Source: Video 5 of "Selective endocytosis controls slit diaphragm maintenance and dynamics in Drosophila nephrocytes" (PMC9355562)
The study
The authors use garland cell nephrocytes of Drosophila larvae, podocyte-like cells that form slit diaphragms (filtration structures) at their surface, and test what endocytosis does for the slit diaphragm protein nephrin (fly Sns).

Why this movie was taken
It follows nephrin live while Rab5, a small GTPase of early endosomes, is being silenced. The cell carries one copy of nephrin-GFP (green; GFP inserted at the C-terminus of the endogenous gene) and has expressed Rab5-RNAi for 24 h. Nephrocytes were dissected, mounted in medium with 1% low-melting agarose and filmed by confocal microscopy. Single panel, one channel. The caption says tangential section, but the curved edge in the frames looks more like a cross section, so the plane is unsure. The printed clock runs from 00:00 to 00:45, probably hours:minutes (other captions in the series give elapsed time in minutes). Scale bar 5 µm.

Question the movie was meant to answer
Does the distribution of nephrin-GFP along and beneath the cell surface change over time during acute Rab5 silencing, and if so, how?

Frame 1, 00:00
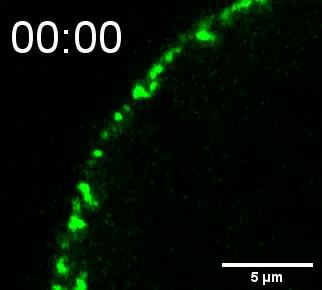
The garland nephrocyte filters hemolymph through slit diaphragms, in which nephrin (Sns) molecules pair with the Neph1 homologue Kirre across narrow slits in the plasma membrane. Behind each slit, the membrane folds inward as a labyrinthine channel, where filtered cargo is endocytosed. From other work, nephrin itself is also internalised, and Rab5 directs fusion of incoming vesicles into early endosomes; silencing Rab5 in nephrocytes lowers slit diaphragm density at the cortex and leaves internal aggregates of slit diaphragm proteins (PMC8710305). Silencing it here tests whether this traffic keeps nephrin confined to the surface slits.

After 24 h of Rab5-RNAi, this cell still holds most of its nephrin at the periphery, while the deeper cytoplasm is almost free of signal. The protein is unevenly spread, however: dots and larger clumps alternate with dim stretches along the cell edge, where a control nephrocyte filmed in cross section in the same study shows an unbroken line. In a Rab5-silenced cell of that study seen face-on, nephrin runs in lines with gaps between them, so many dots here are probably single slit diaphragm lines cut across, and the dim stretches early gaps. Several clumps reach about a micrometre inward, so some nephrin probably already lies in channel membrane or in stalled vesicles just beneath the surface; GFP alone cannot separate these, and an oblique section could exaggerate the depth.

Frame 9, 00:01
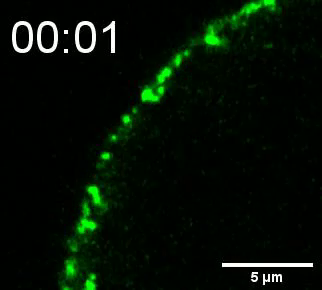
The nephrocyte keeps its nephrin in essentially the same places over this minute. The whole cell edge shifts about half a micrometre toward the cell interior, but the dots, clumps and dim gaps move together and keep their order and spacing, so this is drift of the cell or stage rather than retraction of the surface or nephrin transport.

Freely moving endosomes in other cells can travel micrometres within seconds, so pools this steady are probably held in place, either by binding to Kirre and the scaffold beneath the slits or within membrane still joined to the surface. Stalled, tethered vesicles remain possible. One large clump, already joined to its inner neighbour in a hook at the start, keeps that link, and another toward the lower end of the edge looks more two-lobed, which a slight focus change could do. No nephrin is seen leaving for the deeper cytoplasm, so any redistribution must be slower than a minute.

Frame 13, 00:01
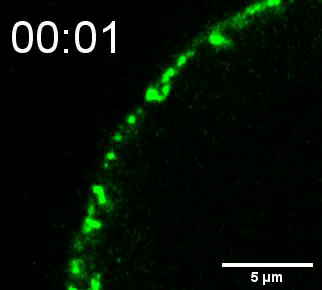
The nephrocyte still holds its nephrin in the same surface pools, with no visible exchange between the cell edge and the deeper cytoplasm. The edge drifts inward by roughly another quarter micrometre, and the clumps, dots and gaps again travel together.

The hook between the large clump and its inner neighbour persists through this drift, which makes a passing focus change a less likely explanation. The two may share one continuous patch of nephrin-bearing membrane, such as a shallow infolding, although two touching vesicles would look the same at this resolution.

Finer details do vary: a small dot sharpens in one of the dim gaps, and the large clump on the upper edge shows a clearer tail pointing inward. These could be small local rearrangements of nephrin, but because the neighbouring stretch of edge also looks smoother, a slightly different section through the same membrane is at least as likely. I would not yet call the tail new internalisation.

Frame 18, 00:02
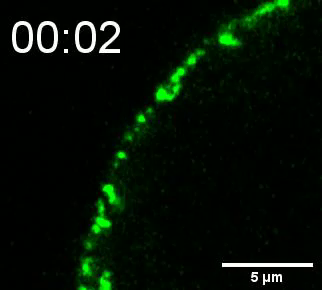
The nephrocyte keeps its nephrin in the same set of surface pools, and none is seen leaving for the deeper cytoplasm. The edge drifts inward by about another half micrometre with the order and spacing of the clumps intact, so the pools still behave as if anchored to the surface or its infoldings.

The hook has now lasted through repeated drift, its inner arm thinner but still joined to the large clump. This favours one connected patch of nephrin-bearing membrane, though tethered vesicles are not excluded. The inward tail on the upper clump reaches no deeper than before, which argues against progressive internalisation there.

The two-lobed clump lower down now looks like an inner body with a small dot on its outer side, and the faint line beside the upper clump has dimmed. Local nephrin rearrangement or loss could do this, but so could a slightly different section, and one interval cannot decide.

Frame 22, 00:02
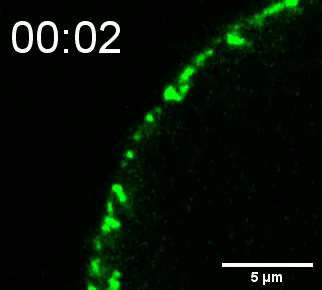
The nephrocyte still retains its nephrin in the same surface pools. The edge moves about another half micrometre, and the clumps and dim gaps keep their order and spacing, which again fits whole-cell drift. No nephrin-bearing structure crosses into the deeper cytoplasm, so Rab5 loss is not driving visible bulk transfer on this timescale.

The hook stays joined, but its inner arm looks shorter and thicker, while the paired dots just above it blend into one short rod. Nephrin could be shifting within connected membrane, though a slight change of section would also merge neighbouring dots. A tiny dot in the dim stretch fades into haze, and the haze inside the elongated clump farther down weakens too, so neither gives evidence of nephrin accumulating deeper.

The lower two-lobed clump keeps its outer dot, making a momentary fluctuation less likely there. A faint speck lies just inward of the upper clump's tip, too weak to call a detached vesicle.

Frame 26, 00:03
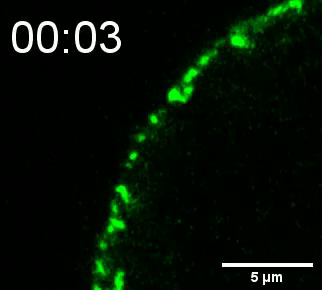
The nephrocyte still holds its nephrin in the same surface and near-surface pools. The edge drifts inward by about a quarter micrometre with the pattern intact, and the deeper cytoplasm gains no clear nephrin-bearing structure. Three minutes is probably too short for stalled traffic to redistribute much of an anchored protein.

The hook stays joined and moves as one unit, adding weight to a shared membrane patch without excluding tethered vesicles. The upper clump becomes rounder, and faint signal stays close to its inner side, so the speck noted there has not departed as a vesicle. Beside this clump, nephrin along the outer edge looks broader and more diffuse. It could be spreading out of a tight line, but a more oblique section through folded membrane would look the same.

Near the lower end, the knobbly inner clump now reads as a smoother rod, perhaps a local rearrangement within existing membrane, with no inward travel beyond the drift.

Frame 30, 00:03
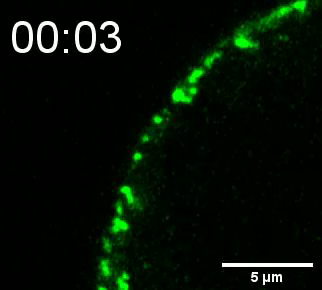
The nephrocyte keeps its nephrin in the same peripheral pools, and several apparent rearrangements now reverse, which points to small shifts of the section or local membrane jitter rather than directed traffic. After about a quarter micrometre more inward drift, the upper clump has its inward tail again, still attached. The broad signal along the edge beside it has narrowed toward a line, so my earlier suggestion that nephrin might be spreading there loses support. The inner body near the lower end, which I read as smoothing into a rod, is knobbly again.

The hook's inner arm now ends in a more distinct dot, still touching the rest. This could be a bead of nephrin-bearing membrane or a tethered vesicle, but it has not moved inward relative to the large clump, so I would not call it budding. A faint speck more than a micrometre beneath the upper edge is slightly crisper, yet haze was already there, so it is no evidence of new internalisation.

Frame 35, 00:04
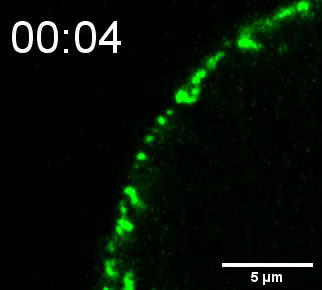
The nephrocyte still keeps its nephrin in the same peripheral pools, and the small differences within them do not add up to net inward transport. The edge and its clumps drift together by about another fifth of a micrometre. The bead ending the hook's inner arm, which had looked more distinct, is now broadly joined to the arm and nearly meets the rod above. This weakens a budding vesicle and favours connected nephrin-bearing membrane, perhaps an infolding seen in section.

Nephrin along the upper edge looks dimmer and patchier, while a small dot in the dim stretch sharpens again. Because that dot has come and gone before, a slight change of section is the simplest reading. The elongated clump farther down has a clearer inward tail, where haze already lay. The deeper speck is more diffuse and appears about half a micrometre farther in; it is too faint to be sure it is the same structure, so I would not call this endosome movement.

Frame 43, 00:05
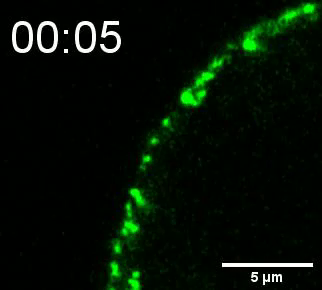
The nephrocyte still keeps its nephrin in the same peripheral pools, and what varies is how each pool is subdivided rather than how deep it lies. The edge drifts inward by roughly another third of a micrometre, with the clumps carried along in order.

The hook's inner arm separates again from the rod above but stays joined to the large clump at its base. Its apparent approach to the rod was therefore transient, while the link to the clump persists, as expected if those two share one membrane infolding. The inner body near the lower end now shows a small dot at its upper tip. This could be a constriction in nephrin-bearing membrane or a vesicle coming into focus, and one view cannot establish fission.

The upper clump's inward tail shrinks once more, the small dot in the dim stretch fades, and the deeper speck is no longer distinguishable. None of these behaves like nephrin accumulating in the interior.

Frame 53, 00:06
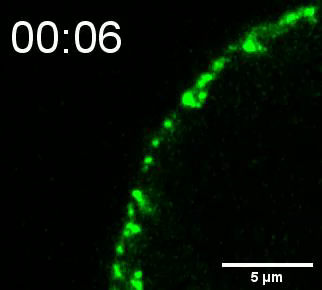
The nephrocyte keeps its nephrin in the same surface and near-surface pools, and drift slows to little more than a tenth of a micrometre, so these differences owe less to whole-cell movement within the plane. The hook's inner arm now ends in a rounder bead, still linked to the large clump at its base and no deeper than before. Nephrin probably gathers in a swollen or folded part of that membrane; a tethered vesicle remains possible, but its release is not seen.

The dot at the tip of the inner body near the lower end persists and is set off more clearly, making a momentary focus effect less likely, though a constricted channel and a neighbouring vesicle would look alike. Inward tails on the upper clump and the elongated clump strengthen again, both still attached. Because such tails have come and gone before, they more likely mark existing infoldings wavering through the section than new internalisation. The deeper cytoplasm gains no clear nephrin-bearing structure.

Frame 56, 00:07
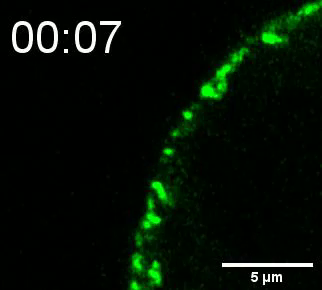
The nephrocyte retains its nephrin in the same peripheral pools, even as the whole pattern moves by about 1.2 µm, far more than in the previous interval. Clumps at both ends shift in the same direction and by similar amounts while keeping their order, so the cell or stage moved; the surface did not retract.

The hook's inner arm broadens and now meets the rod above, closing a small loop around a dim centre. They nearly met before and separated, so this is probably one folded patch of nephrin-bearing membrane cut at a slightly different level; a cluster of touching vesicles could look similar. The dot at the tip of the lower inner body, set off last time, merges with it again, which weakens the case for a separate vesicle.

One small surface dot dims while haze strengthens just inside it. Local internalisation could do this, but a shifted section is likelier after such a jump. The deeper cytoplasm still gains no clear nephrin-bearing structure.

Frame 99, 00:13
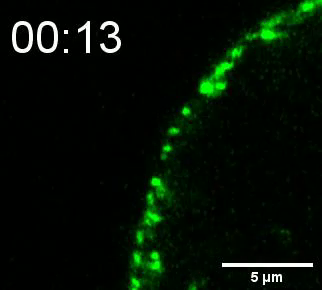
The nephrocyte still holds almost all its nephrin in the same peripheral pools, but signal now builds up in the deeper cytoplasm. One weak patch about 8 µm beneath the near edge is detectable from about 00:08 and brightens over the next five minutes, and a brighter dot lies 3–4 µm inward near the lower end. These could be nephrin in endosomes or deep infoldings coming into the section, but neither is seen leaving the surface, and the lower dot may simply have moved into view with the 0.2 µm drift.

At the surface, the small dot that had dimmed recovers steadily while the haze inside it weakens, so my earlier hint of internalisation there loses support. The hook's loop reopens but its bead stays at the same depth.

The lower inner body gradually resolves into two dots and stays that way. This favours a real rearrangement over flicker, either constricting membrane or adjoining vesicles, though slow focus drift could also separate them.

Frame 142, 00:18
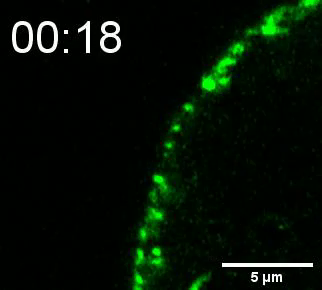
The nephrocyte now shows a clear nephrin-bearing structure 3–4 µm beneath the near edge, while its surface pools stay in place. What first looked like a dot at the lower border lengthens over the first few minutes and is now a bright, oblique streak about a micrometre long. The cell drifts only about a quarter micrometre, and the streak's inner tip advances further than that, so my earlier idea that drift alone brought it into view is no longer sufficient.

A continuous streak fits nephrin along a membrane sheet or tube better than a single small endosome. It is probably a deep infolding, with nephrin spreading along it or the section catching more of it. In another Rab5-silenced cell of this study, nephrin-bearing protrusions reach 2–3 µm inward while still joined to the surface. Here the other end leaves the field, so a link cannot be tested, but the streak lies well inside the outline of this cell, so a neighbour's edge is unlikely.

At the surface, the lower inner body's two dots stay separate and the hook's bead stays shallow. The patch about 8 µm deep keeps brightening and spreads into an arch about 2 µm across, like membrane draped over a small unlabelled body; whether it is endosomal is unclear.

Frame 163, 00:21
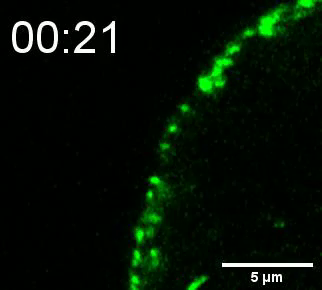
The nephrocyte keeps its nephrin in the same surface pools, and the deep streak near the lower border has stopped advancing. The streak stays bright and similar in shape throughout, and its tip shifts little beyond the whole cell, which jitters and ends about 0.2 µm outward. A structure this steady fits nephrin held in an infolding better than a freely moving endosome; its earlier growth was probably partly a change of section.

The lower inner body no longer supports a lasting split: one of its two dots dims and blurs into haze around the other, so my reading of a stable separation was too strong. This fits connected nephrin-bearing membrane better than fission. The three isolated dots along the dim stretch hold their spacing, as expected for anchored pools.

The deep patch does change: its arch draws into a compact spot under a micrometre across by about 00:20, with a peak roughly a third brighter than at 00:18. Nephrin could be gathering in one slow endosome or membrane knot, or the section could now pass through its densest part. No surface pool is seen to supply it.

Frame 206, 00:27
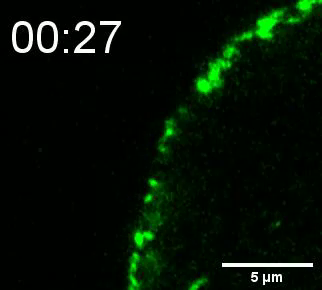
The nephrocyte keeps its main surface nephrin pools, but nephrin along its lower edge loses definition. The two-lobed clump there blurs into haze by about 00:26, leaving a dim stretch about 1.5 µm long; the inner body below it fades unevenly, and the inner part of the elongated clump above softens, while the whole pattern shifts only about 0.1 µm net. No dot leaves for the interior, so bulk inward transport is an unlikely explanation. Nephrin could be dispersing within folded membrane, or the infoldings could be slipping out of the section.

Changes are mixed along the same edge: an inner dot brightens against its outer clump over the last minute or two, and the outermost dots below form a thin line. Uniform bleaching would not brighten that dot. In the dim stretch, a second spot slowly appears beside the middle dot, perhaps a local rearrangement, whereas the dot nearest the hook dims only at the end, as a focus shift could cause.

The deep streak stays put, and the compact deep spot gains no more nephrin.

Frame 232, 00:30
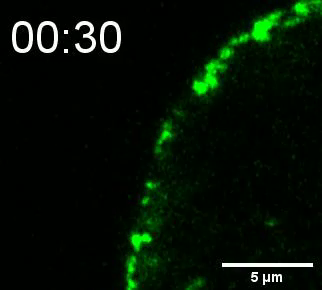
The nephrocyte keeps its main surface nephrin pools, while weaker pools lose signal without any visible transfer inward. In the dim stretch, the dot nearest the hook first recovers, then spreads into haze over about two minutes and stays faint. Its neighbours become linked by a thin line along the edge. Nephrin could be loosening from one anchored cluster and spreading within the membrane, but a slowly shifting section through a folded surface would also blur one dot while joining others.

The deep streak, steady before, dims progressively from about 00:29, and the haze inside the lower edge weakens too. The large clumps stay bright and the pattern drifts only about a quarter micrometre outward, so uniform bleaching or drift within the plane does not explain this well. The streak and haze are probably leaving the section, although local loss of nephrin remains possible. The compact deep spot stays at about the same strength, so there is still no evidence that the lost signal accumulates inside the cell.

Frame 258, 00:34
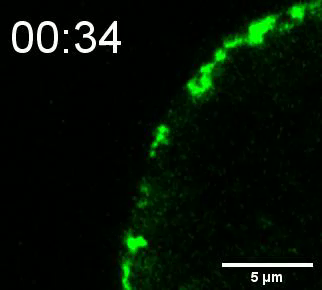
The nephrocyte keeps its main nephrin pools at the surface, and the hook now opens into a cup about 1.3 µm wide. From about 00:31, nephrin curves around a dim centre, with the gap facing outward, and this shape persists through back-and-forth drift (about 0.3 µm net outward). A shallow pocket of plasma membrane lined with nephrin would look like this, but so would a curved slit diaphragm line caught lengthwise by a more oblique section; both fit better than touching vesicles.

In the dim stretch, the dot nearest the hook is nearly lost, while the neighbouring group brightens into a compact cluster with a thin outer tail. Nephrin could be gathering there, but the lost dot fades in place without moving toward it.

The deep streak and the compact deep spot, which lie several micrometres apart, fade almost completely within the same few minutes, and two edge dots farther down weaken. Since the large clumps stay bright, this joint loss points to a shifting section rather than bleaching or separate trafficking events. None of the lost signal reappears deeper.

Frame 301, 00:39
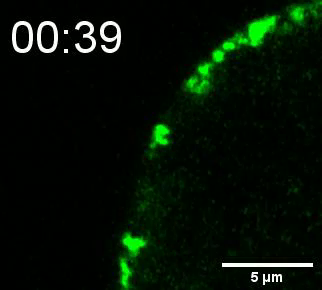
The nephrocyte keeps its main nephrin pools at the surface, but signal keeps redistributing among them: the cup fades while the compact cluster in the dim stretch strengthens. The cluster develops into a bright C about 1 µm across by about 00:37 and keeps that shape, while the dots of its outer tail dim mainly near the end. Nephrin could be coalescing from the tail into one folded patch, but no transfer is resolved, and a shifting section could also bring out the C. Its notch faces the interior, so it does not look like a simple pocket open to the outside.

The cup does not widen. Its gap nearly closes around 00:37–00:38 and partly reopens, so I gave its outward opening too much weight as evidence for a surface pocket.

Farther down, the two weak edge dots dissolve into haze by about 00:37, lengthening the stretch without distinct nephrin clusters. This could be local loss of slit diaphragms or a change of section. The deeper cytoplasm gains no nephrin-bearing structure, so the fading pools leave no visible endosomal store.

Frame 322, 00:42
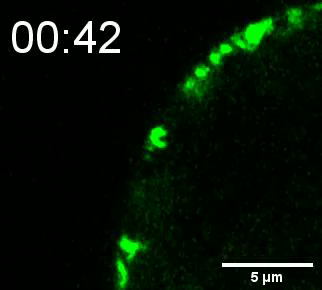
The nephrocyte keeps its main nephrin pools at the surface, but the cup now loses its inner wall. Within about a minute of 00:39, nephrin there blurs from a nearly closed loop into haze and stays that way, leaving one dot on the outer side, while the dot just above stays bright. The haze lies at the same depth as the lost wall, so nothing suggests inward transport. The nephrin-lined fold may be flattening or its nephrin dispersing along the membrane, but the fold could equally be slipping out of the section.

The C holds its size and inward-facing notch through about 0.2 µm of outward drift, as expected for nephrin anchored on one stable, curved patch of membrane. Its faint tail dots persist rather than emptying into it, which weakens my earlier idea of coalescence.

The edge farther down stays without distinct clusters, with diffuse signal just beneath. No discrete nephrin-bearing structure builds up deeper, so the fading pools still have no visible endosomal destination.

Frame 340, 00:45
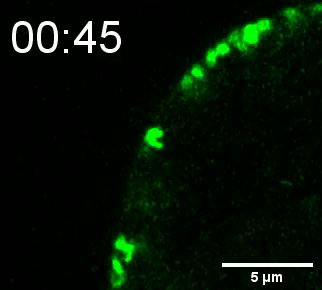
The nephrocyte keeps its main nephrin pools at the surface, but several subdivide as the pattern drifts about 0.2 µm outward. From about 00:43 the upper clump gradually resolves into a rounder body and a smaller outer dot. Near the lower end, the inward spike fades while the elongated pool beside it opens into a narrow loop. Nephrin probably lines folded membrane there, with folds reshaping or being cut at another level; separation into vesicles is not shown. The C persists, its notch narrowing and reopening, while its tail dots blur into haze without visibly joining it.

Over the 45 minutes, stretches of edge lost distinct dots while compact clusters persisted, and the share of the filmed edge carrying clear nephrin fell from about two thirds to one half. A control nephrocyte in the same study keeps an unbroken line for an hour, even when its section shifts, so this fits gradual slit diaphragm loss, with nephrin retained in near-surface clusters when Rab5 is silenced; one drifting section cannot settle how much is loss. A faint streak deep in the cytoplasm appears only in the last image, so no endosomal accumulation of nephrin is demonstrated.

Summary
Garland nephrocytes filter hemolymph through slit diaphragms built from nephrin (Sns) and Kirre, which guard membrane channels where filtered cargo is endocytosed. Rab5 normally passes internalised cargo to early endosomes. After 24 h of Rab5-RNAi, this cell still holds most nephrin at its periphery, but in uneven dots and clumps, some reaching about a micrometre inward; a control nephrocyte in the same study shows an unbroken line. From 00:00 to 00:07 these pools keep their order while the cell drifts about 4 µm, as expected for anchored protein. From about 00:21 to 00:39, weaker pools fade or blur into haze just beneath the edge, while one small group of dots becomes a bright C about 1 µm across by 00:37. A deep patch builds from 00:08 into a compact spot by 00:20, and a deep streak appears between 00:13 and 00:18; both fade together by 00:34, probably deep membrane passing through the section. By 00:45, nephrin sits in fewer compact clusters separated by long dim stretches. No nephrin-bearing structure is seen leaving the surface for the interior.

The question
The movie answers it partly. Along the surface, nephrin changes from a beaded line, with the widest gaps about 1.5 µm at 00:07, to clusters separated by dim stretches of roughly 2.5 and 5 µm at 00:45; 00:27 is intermediate. Edge carrying clear nephrin falls from about two thirds to one half from 00:08 to 00:45, while the summed signal along the filmed edge hardly changes, because other clusters brighten. This fits progressive slit diaphragm loss with nephrin held in fewer clusters. Beneath the longest gap, edge signal falls about fivefold, but signal 2–3 µm deeper barely rises, and no lasting endosomal accumulation is shown. In another Rab5-silenced cell of this study, attached protrusions and separate deep dots are plain, so similar structures in this section should have been visible. The change is slow, over tens of minutes. The control's section also shifts late, broadening its line without opening comparable gaps; that supports real loss, but in a sparser cell a shifting section of uncertain plane could still enlarge gaps.

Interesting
1. Clusters persist, and some strengthen, while neighbouring dots disappear. The dots fade in place rather than sliding into the clusters. Diffuse nephrin may still move laterally into stable clusters, or unstable pools may be lost. I am fairly sure of the coarsening within this section and unsure of the mechanism. Z-stacks of control and Rab5-RNAi cells, with photoconvertible nephrin, would distinguish these.

2. Nephrin forms cups, loops and a C about 1 µm across. These may be folded membrane carrying nephrin inward, as Rab5 silencing is known to leave slit diaphragm proteins on membrane ingressions (PMC8710305), or slit diaphragm lines caught lengthwise as the section becomes more oblique; vesicle clusters are less likely. I have low to moderate confidence in the folds. Correlative electron microscopy, or brief surface labelling with an extracellular nephrin antibody without permeabilisation, would show whether they remain continuous with the outside.

3. Diffuse signal lies beneath edge that has lost its dots. It could be nephrin freed from slit complexes within channel membrane, in small vesicles, or membrane cut obliquely. My confidence is low. Photobleaching recovery could compare its mobility with that of the clusters, and co-imaging Kirre and a membrane marker could tell slit loss from tilt.

